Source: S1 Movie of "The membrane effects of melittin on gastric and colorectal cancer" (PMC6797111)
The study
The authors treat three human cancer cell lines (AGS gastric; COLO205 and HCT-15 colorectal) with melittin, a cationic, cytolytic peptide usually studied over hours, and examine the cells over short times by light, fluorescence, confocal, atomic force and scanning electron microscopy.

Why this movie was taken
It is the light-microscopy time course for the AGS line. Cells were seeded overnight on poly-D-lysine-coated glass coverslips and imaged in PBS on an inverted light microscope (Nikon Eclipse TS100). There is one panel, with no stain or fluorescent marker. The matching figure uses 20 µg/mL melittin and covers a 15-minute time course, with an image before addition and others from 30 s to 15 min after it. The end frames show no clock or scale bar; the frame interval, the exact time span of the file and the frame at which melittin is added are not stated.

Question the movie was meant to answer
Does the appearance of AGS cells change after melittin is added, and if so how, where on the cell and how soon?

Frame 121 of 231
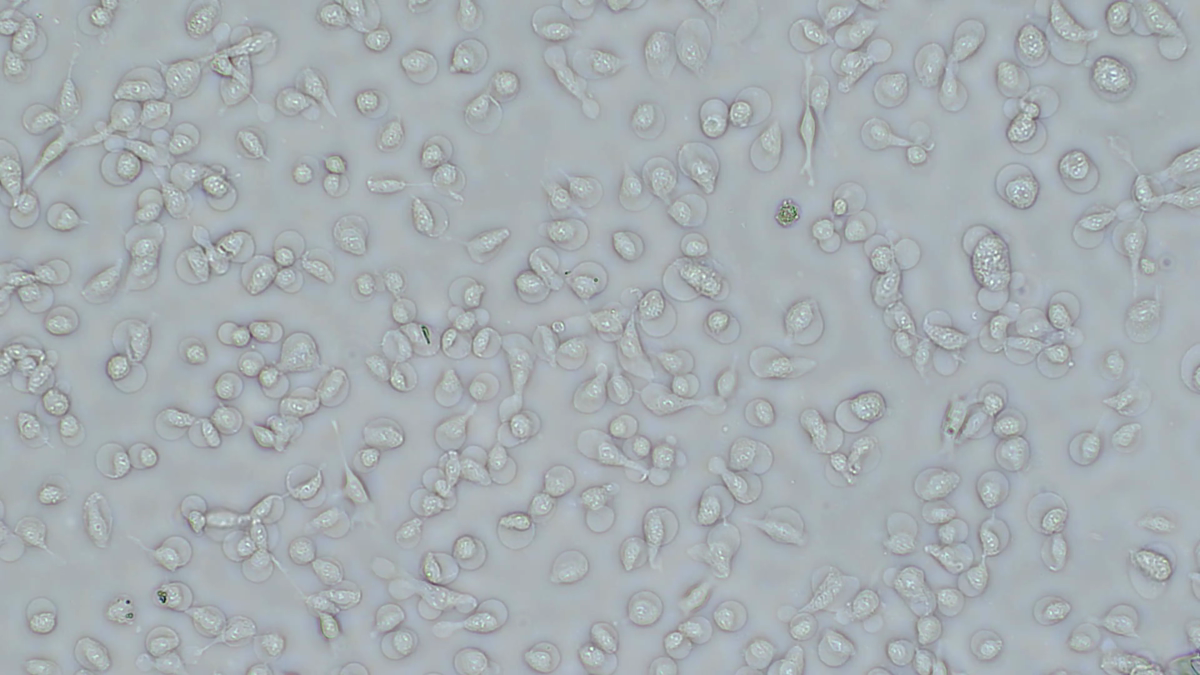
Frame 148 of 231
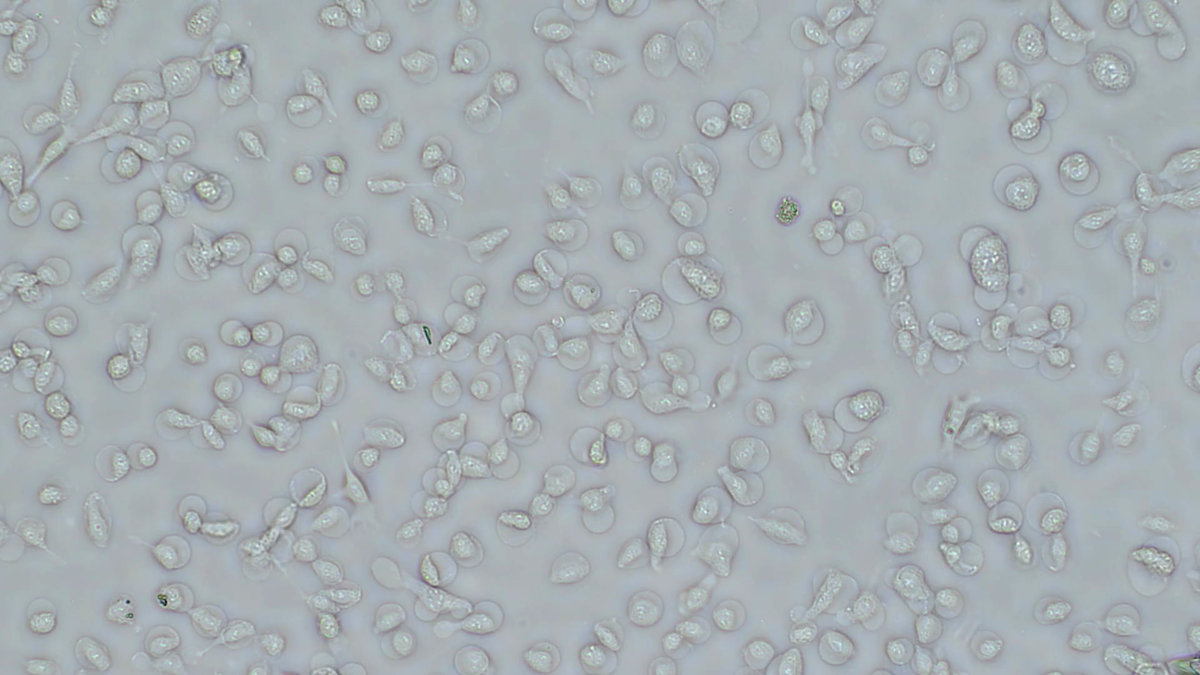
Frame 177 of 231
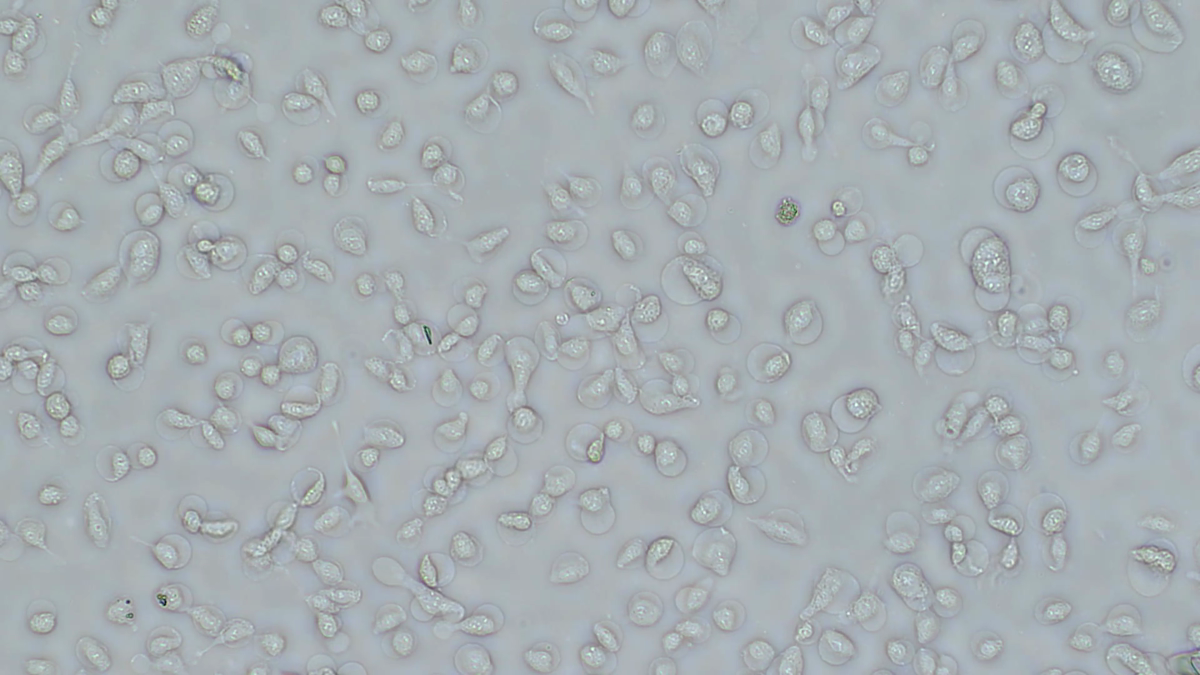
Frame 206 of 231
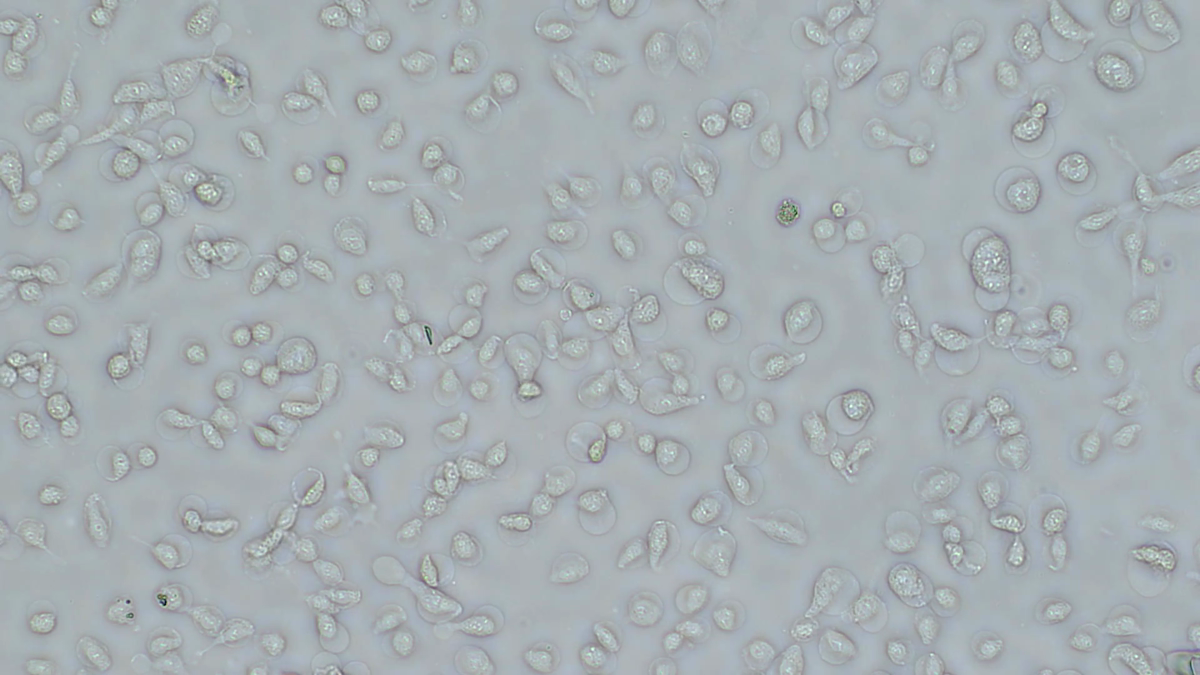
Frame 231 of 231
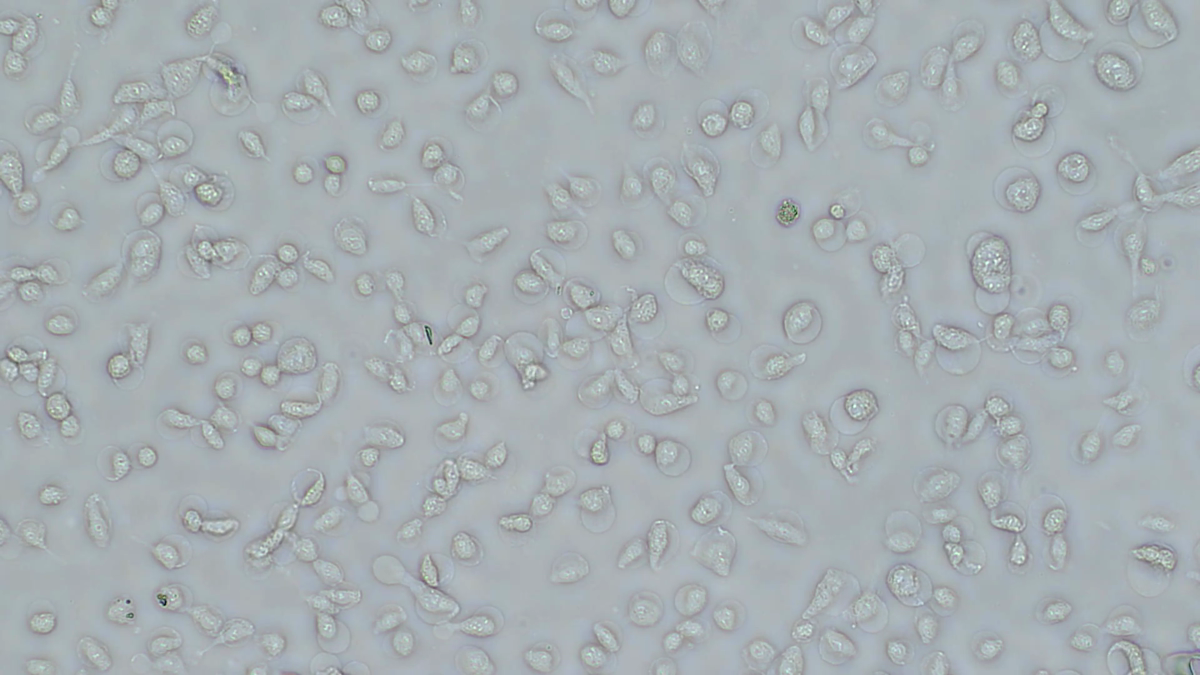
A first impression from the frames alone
A process folds into the envelope and later springs out again. Seen: the process points outward through frame 165, lies as a bright rod against the wall at 171-185, and is extended again by 191 with the former round envelope less evident, staying so to the end. Known: keratin networks in epithelial cells are elastic and resist many treatments. Inference: membrane tension bent a still-elastic process, and a fall in tension released it, so the cell works as a crude tension gauge. It argues against complete loss of the cytoskeleton after membrane failure. Already described in the notes, but still unexplained.

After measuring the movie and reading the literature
Squeezed dying cells suddenly spring back long
In three measured stomach cancer cells treated with melittin, a cell squeezed round inside its swollen membrane balloon sprang back to a long shape within one movie frame; the likely but untested cause is that the balloon lost tension while the cell's inner framework was still elastic.

Untested first: nothing here shows a hole, a leaked dye or a filament. What is seen is a shape change; its cause is inferred. It was measured in three cells of one movie, with two more by eye.

After melittin, AGS cells blow out clear lobes that merge into a dome around a granular body. In the cell first noted, a short process points outward until frame 167. At 168 it turns sharp and swings upward, as if its tip had let go of the glass, and is then laid against the rim as a bright rod. The outline becomes almost circular (0.998 at 185) and its longest diameter falls to 42 px. One frame later the process is out: circularity 0.95, then 0.87; diameter 50, then 55 px; the cell snaps back to its old place.

Thirty-two of 36 ranked one-frame jumps were inspected. Two gave the same measured sequence, at frames 97 and 180; two more look similar by eye. Because cells were chosen for sudden change, this is not a frequency. Nearest cells and a particle move no more than 0.05 px at the event, although one larger neighbour shifts by up to 0.5 px around it. One intact dome stays unchanged.

The favoured reading is that a taut envelope squeezed an elastic remnant and then lost tension. Dome contrast falls from the release frame in two of three cells, as leakage would give. Several results pull the other way. In the second cell contrast falls clearly only two to four frames after the recoil. Projected area does not shrink in any of the three, rims do not fade at release, and a fourth cell seems to keep its dome. An unlatching that pushes out an intact envelope therefore remains a serious rival. The first reader is right that the process folds and rebounds and that the remnant is still springy; the rebound takes one frame, the fold seems to start with lost adhesion, and keratin and a 'tension gauge' are untested.

The paper reports blebbing, detachment, and a process that swells and shrinks, but no recoil (Figs 2 and 4). The one process followed in S4 does not rebound; S2 and S3 are unsuitable; S5 and S6 were not examined. The nearest opened paper describes tension rupture of spherical hypotonic 'cell-vesicles'. Only the shape recovery of the remnant is left as new. A leak dye with labelled filaments, or puncture of taut domes, would decide.

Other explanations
1. Mechanical release with an intact envelope: a folded process or a stuck edge unlatches and pushes the envelope out; contents leak afterwards or not at all (about 28%). For: same-frame timing, no area loss, A's accelerating creep before release, B's contrast falling only after recoil, D's dome persisting by eye. Against: A and C lose contrast from the release frame; B and C show no hinged fold.
2. Focus change or cell rotation imitates the fold (about 6%). For: A tilts and its process changes focus at 168. Against: the outline goes from 0.998 to 0.87 while an intact neighbour stays unchanged, and the left edge jumps 7 px.
3. Fluid current or stage knock (about 3%). For: one larger neighbour moves 0.25-0.5 px around the event. Against: it shifts stepwise on its own through the window; two nearer cells and a particle move <=0.05 px; the events fall at unrelated frames 97, 180 and 186.
4. Active contraction and re-extension by a living cell (about 3%). Against: one-frame speed and the paper's 1% AGS viability after 1 minute at 20 micrograms/mL.

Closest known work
Nearest opened: PMC7750460 (keyword passages). CHO cells in strongly hypotonic medium form near-spherical 'cell-vesicles' that behave like strained lipid vesicles; slow tension ruptures leak content and reduce volume within seconds, usually leaving a smaller vesicle. Same: merging blebs, spherical taut envelope, abrupt failure. Differs: water instead of melittin; volume loss is seen there and area loss is not seen here; the passages read describe no remnant springing out long. It also cites nystatin pores causing swelling and tension rupture. What is left as new: only the one-frame shape recovery of the squeezed remnant.
PMC6797111 (source, opened): swelling, blebbing, detachment only.
Not opened, abstract openings only: PMC6294780 (single-cell events before membrane rupture in pyroptosis), PMC7680900 (fascin-actin bundles deform giant vesicles), PMC8360650 (keratin in ghost keratinocytes).
Five searches returned no description of this recoil; that is a limited search.

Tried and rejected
First contour method jumped onto the cell body after release and gave a false area drop; replaced by a guided contour checked by overlay. Fixed-point contrast controls drifted because points crossed rims; replaced by one contour-based control dome. Contour for cell D leaked outwards; its numbers are discarded, leaving D by eye only. B's contour cuts inwards after about frame 100 (overlay), so its late circularity and contrast are weaker evidence. Neighbour (858,410) coupling was considered and set aside because it shifts stepwise on its own and nearer cells stay still. Most other one-frame spikes were cells pulling one another or lobes fusing.

